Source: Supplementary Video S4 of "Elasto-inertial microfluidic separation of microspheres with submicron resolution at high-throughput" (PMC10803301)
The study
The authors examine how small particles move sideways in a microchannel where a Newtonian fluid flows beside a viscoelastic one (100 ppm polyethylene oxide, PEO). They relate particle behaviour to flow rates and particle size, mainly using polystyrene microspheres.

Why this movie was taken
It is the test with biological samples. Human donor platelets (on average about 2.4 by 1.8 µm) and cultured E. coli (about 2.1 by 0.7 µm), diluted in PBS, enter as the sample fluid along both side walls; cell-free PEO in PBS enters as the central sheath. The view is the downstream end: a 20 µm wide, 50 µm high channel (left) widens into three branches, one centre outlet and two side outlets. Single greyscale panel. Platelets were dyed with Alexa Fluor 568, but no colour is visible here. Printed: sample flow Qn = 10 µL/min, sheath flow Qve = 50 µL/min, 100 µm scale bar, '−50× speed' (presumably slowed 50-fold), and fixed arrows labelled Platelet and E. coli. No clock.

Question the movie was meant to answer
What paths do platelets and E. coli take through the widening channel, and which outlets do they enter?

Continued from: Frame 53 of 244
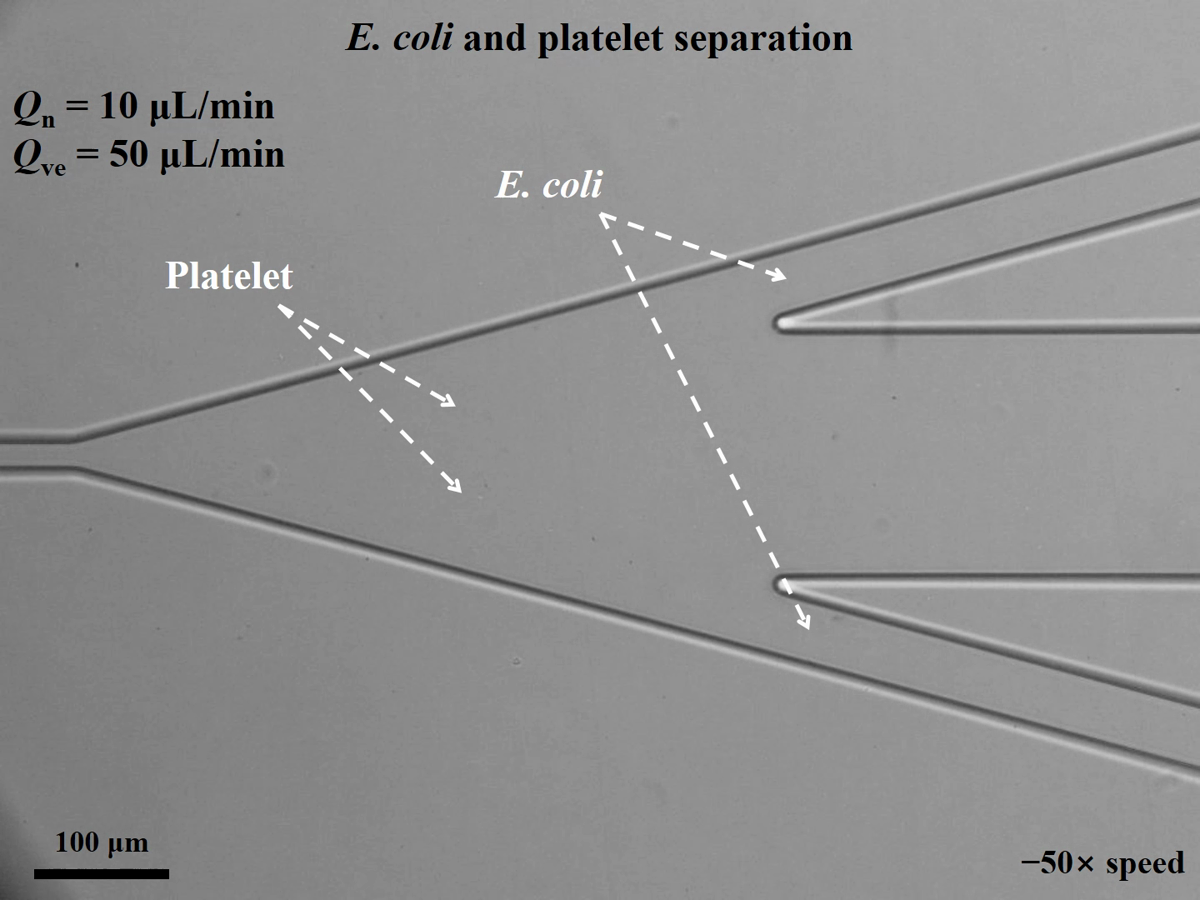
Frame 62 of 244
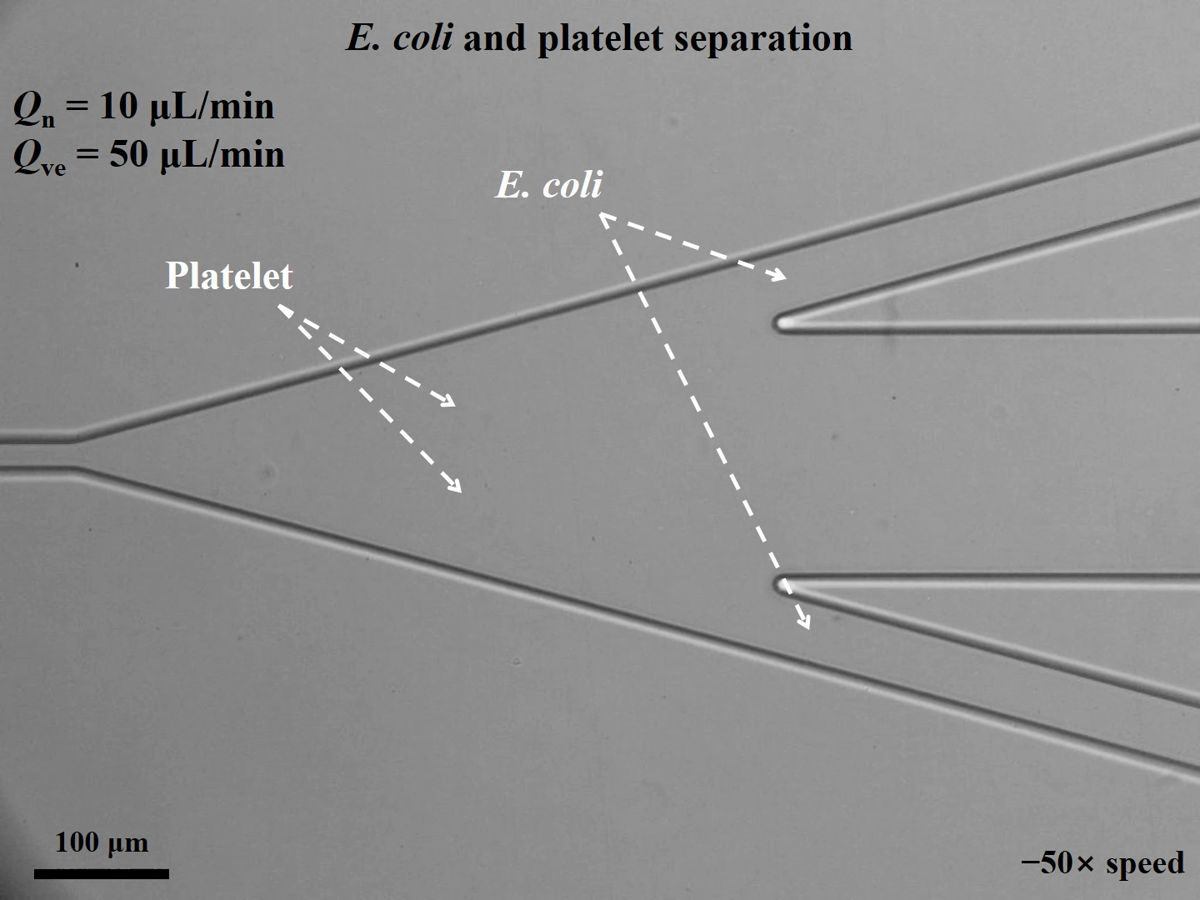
One cell can be followed along the whole lower platelet path. Starting beside the arrow tip, it crosses the widening, passes inside the lower divider and runs down the centre outlet over three further pictures, shifting sideways only as the streamlines spread. Three other cells also enter the centre outlet. A weak speck may be advancing along the lower side outlet, but it is too faint to claim as a bacterium. If the earlier timing holds, about 7 ms has passed, enough to replace the fluid in the widening nearly twice.

Cell shape may matter to the sorting. Upstream, near-wall shear is probably a few hundred thousand per second, enough for a rod like E. coli to tumble in under a tenth of a millisecond in PBS. Any bacterium would then turn many times before the widening, so its 2.1 µm length would count only part of the time, and its 0.7 µm width and small volume would weaken the sideways push. A platelet also turns, but its greater bulk should keep that push stronger. No cell's orientation is resolved here.

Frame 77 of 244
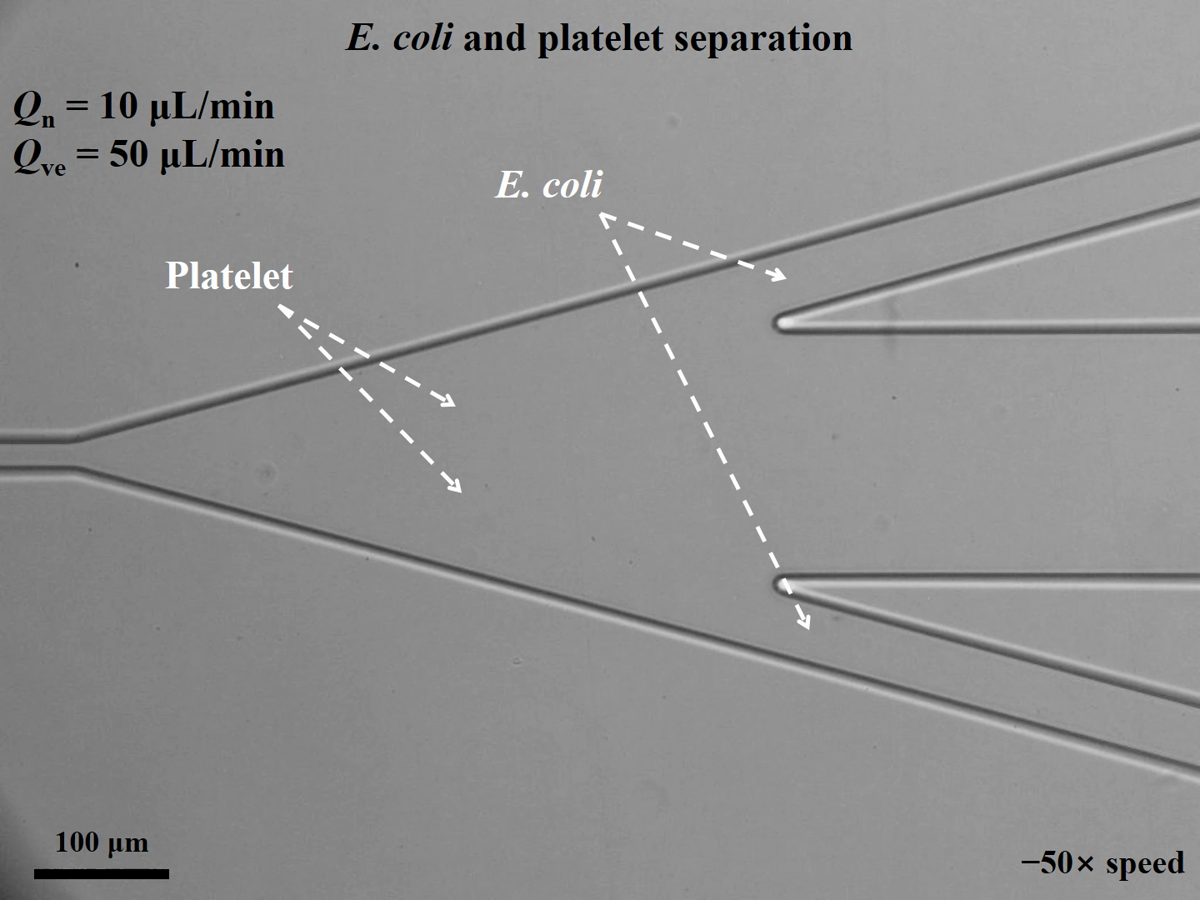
Fewer cells arrive in this stretch: about four enter the centre outlet in some 12 ms, three of them in the lower file. The gap probably reflects chance arrival in a dilute sample, because the cells that do come keep the same paths and speed. No cell is followed confidently into a side outlet. The faint mark inside the lower side outlet stays in one place against the flow, so it is not passing E. coli.

The branch sizes suggest where the sorting decision falls. The centre outlet is nearly four times as wide as each side outlet. If lengths and back pressures are similar, it should take roughly 80% of the flow, leaving about 10% per side. Each PBS layer carries about 8%, so the boundary between outlets probably lies just inside the PEO. E. coli kept in PBS should leave sideways, while a platelet must move slightly beyond the fluid interface to reach the centre outlet. The cells seen here clear that boundary easily, running some 40 µm inside the dividers.

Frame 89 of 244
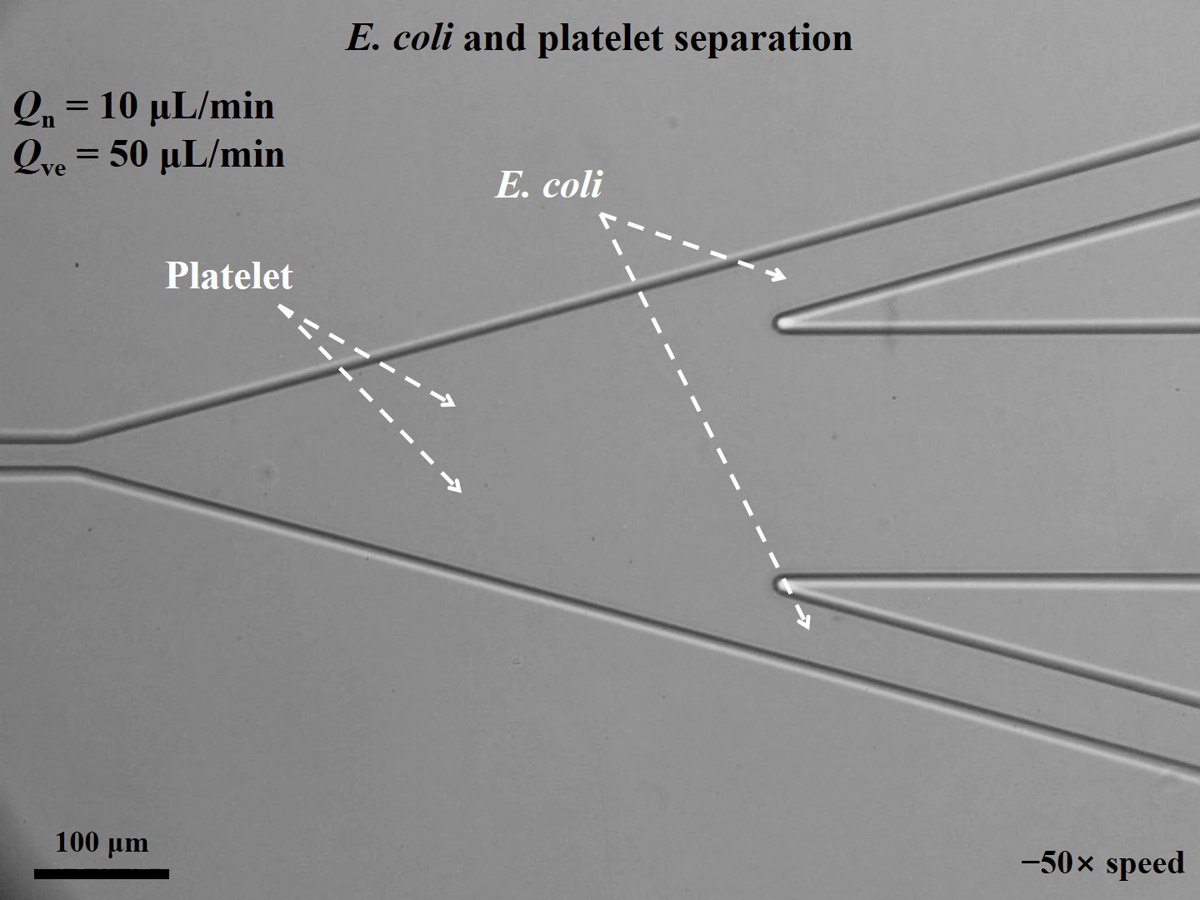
Arrivals stay sparse: only one or two cells can be followed to the centre outlet in about 10 ms, in the lower file, and a faint speck in the lower side outlet is too weak to count as a bacterium. The marks in the centre outlet and at the mouth of the lower side outlet stay in place against the flow.

Depth probably affects both visibility and sorting. The channel is 50 µm high, and fluid near the floor and ceiling moves more slowly, so cells spread over all heights would travel at very different speeds. The cells followed so far nearly all move about 150–165 µm per new picture, which suggests that they share a narrow range of heights. Either migration also gathers platelets in depth, or only those near the focal plane have enough contrast to be seen. Where shear across the width is weaker, the sideways push on a platelet is probably weaker too, so any platelets that miss the centre outlet are most likely to travel near the floor or ceiling.

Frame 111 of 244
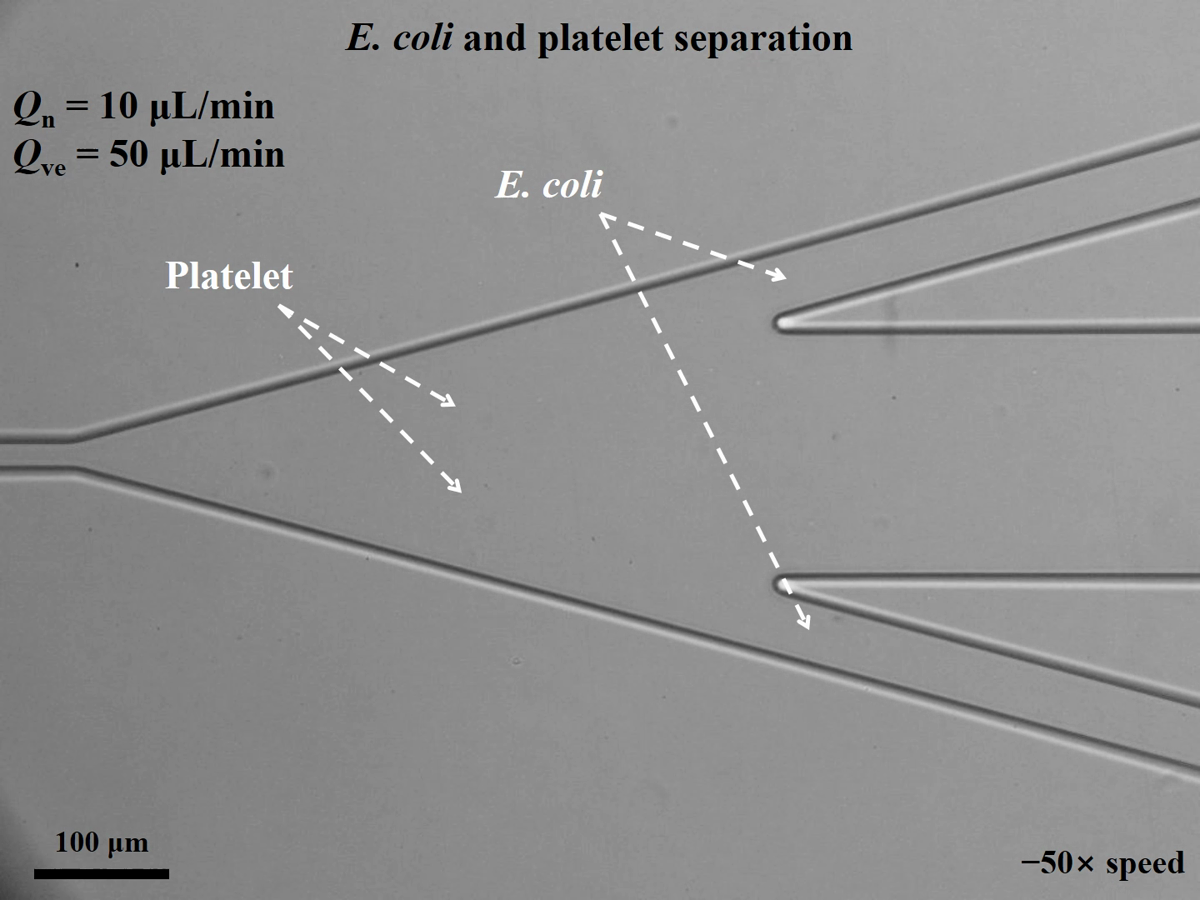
Cells leave by both kinds of outlet in this interval. About seven enter the centre outlet, four from the upper file and three from the lower, and one speck is followed over four pictures from the mouth of the upper side outlet along its branch, at roughly 85 µm each. Its route is the one expected for E. coli, and its slower pace fits the narrower branch. Its identity is inferred from the route alone. The specks and round marks that stay in place are not cells being sorted.

The boundary between PBS and PEO is not visible. At 100 ppm, PEO should barely change the refractive index, so a cell's fluid layer must be inferred from its path. Because the sheath is also made in PBS, and so little polymer adds almost no osmotic pressure, a platelet crossing into it should neither swell nor shrink. Its move to the centre would therefore probably reflect mechanical forces on an essentially unchanged cell. That crossing must happen upstream, because these cells are already well inside when they become visible.

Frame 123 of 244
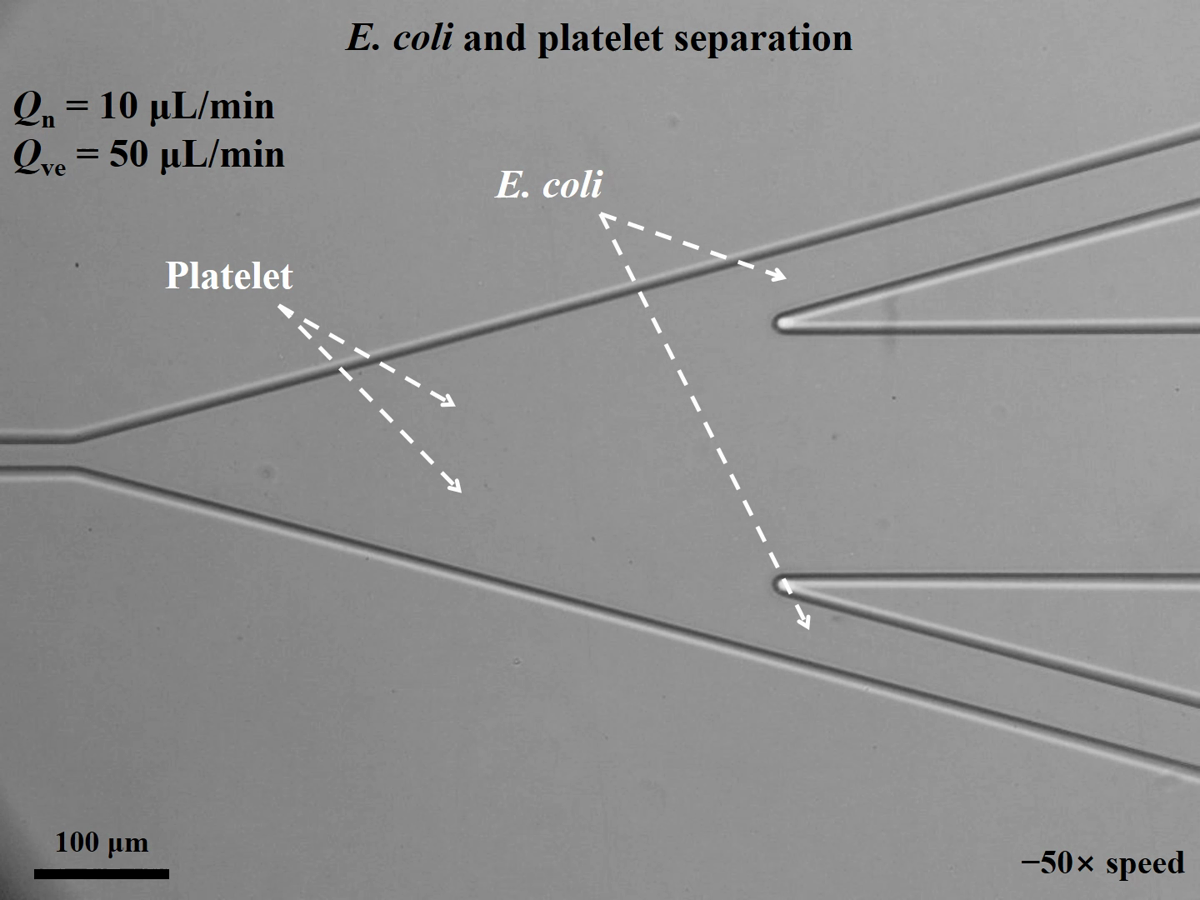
Platelet-like cells come mostly from one side in this interval: about seven of the eight that enter the centre outlet travel in the upper file. Small bursts like this are expected if cells arrive independently in each PBS stream. Meanwhile another cell keeps closer to the upper wall and passes the divider on its outer side into the upper side outlet, the route expected for E. coli. A second, fainter speck may do the same.

Softness could add to the size difference. A resting platelet is held in shape by a membrane skeleton and a microtubule ring, and other work puts its stiffness at roughly a few kilopascals. The few hundred pascals estimated near the upstream walls could therefore deform it slightly, and soft cells generally experience an extra lift away from walls. E. coli, braced by its wall and turgor, should hardly deform. Rigid polystyrene beads would not capture this effect, which is probably secondary to size. No cell deformation is resolved here.

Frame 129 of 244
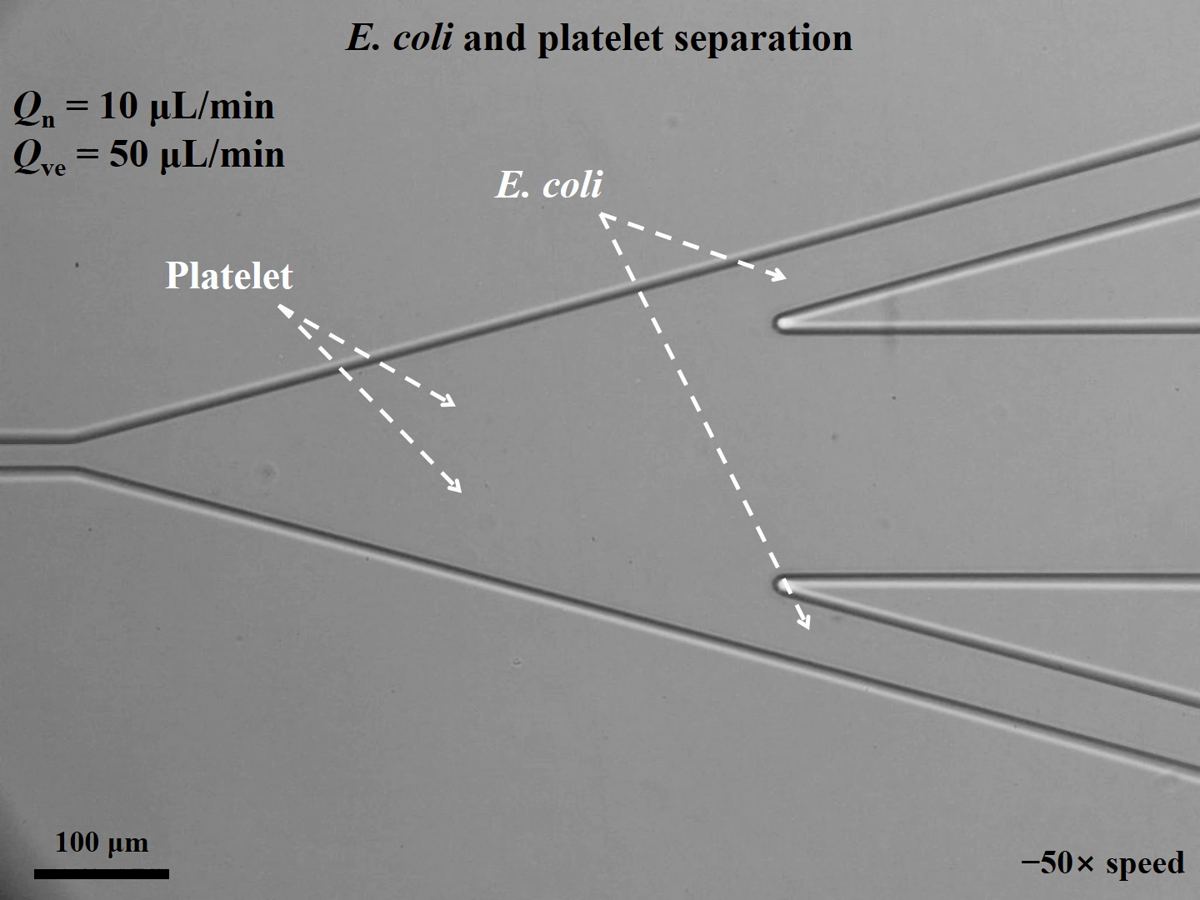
Two cells now travel down the upper side outlet, where bacteria are expected. One passed outside the upper divider earlier and moves about 75–110 µm per new picture; the other leads it along the same branch. Cells in the two central files meanwhile move on into or down the centre outlet. If the earlier timing holds, only about 5 ms has passed, roughly one replacement of the fluid in the widening, yet both routes are in use at once.

Natural variation within each population should limit how clean the sorting can be. Platelets from one donor vary several-fold in volume, and the smallest may be pushed too weakly to leave the PBS layer. E. coli roughly doubles in length before dividing but keeps nearly the same width, so a dividing cell gains volume without becoming much thicker and would probably still stay near the wall. Small platelets leaving through the side outlets are therefore probably a likelier error than long bacteria reaching the centre. Some cells in the side outlet could be such platelets, since shape is not resolved.

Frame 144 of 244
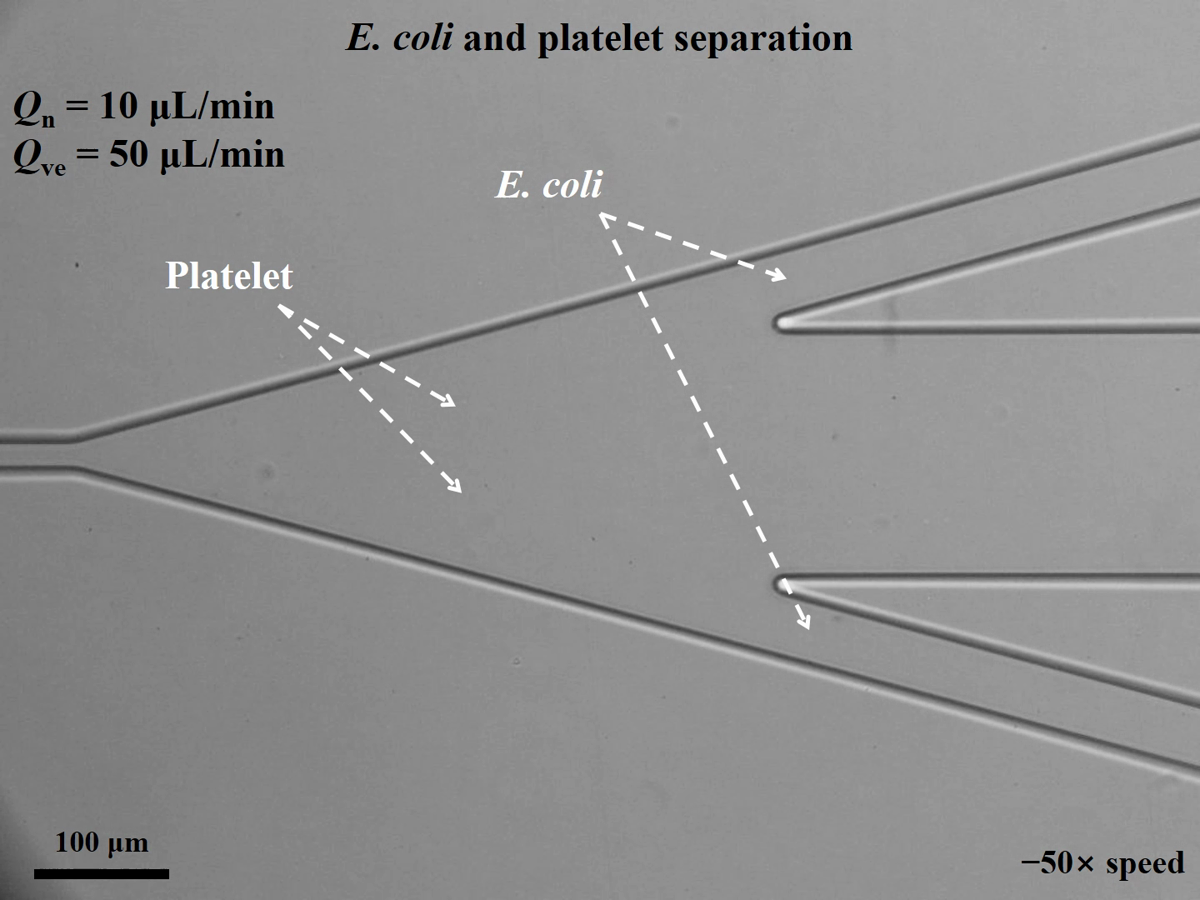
About eight cells enter the centre outlet in this interval, five from the lower file and three from the upper, while two cells in the upper side outlet continue toward its far end. One upper-file cell can be traced unusually far back, to about 160 µm past the narrow channel. Already there it lies roughly a third of the way from midline to wall, and it keeps about that fraction until it passes the dividers. Its outward movement is therefore the spreading of the streamlines, not migration.

This supports the view that PEO does most of its work before this region. Dilute PEO coils typically recoil within about a millisecond or less, depending on chain length, while the fluid spends about 4 ms in the widening under falling shear. Elastic stress should therefore fade as the channel opens, so a platelet still in PBS at the channel exit would have little further chance to be pushed into the core.

Stationary specks and round marks also lie over the solid material outside the channel, so such marks could be dust or flaws in the device or optics, and they say nothing about cell adhesion.

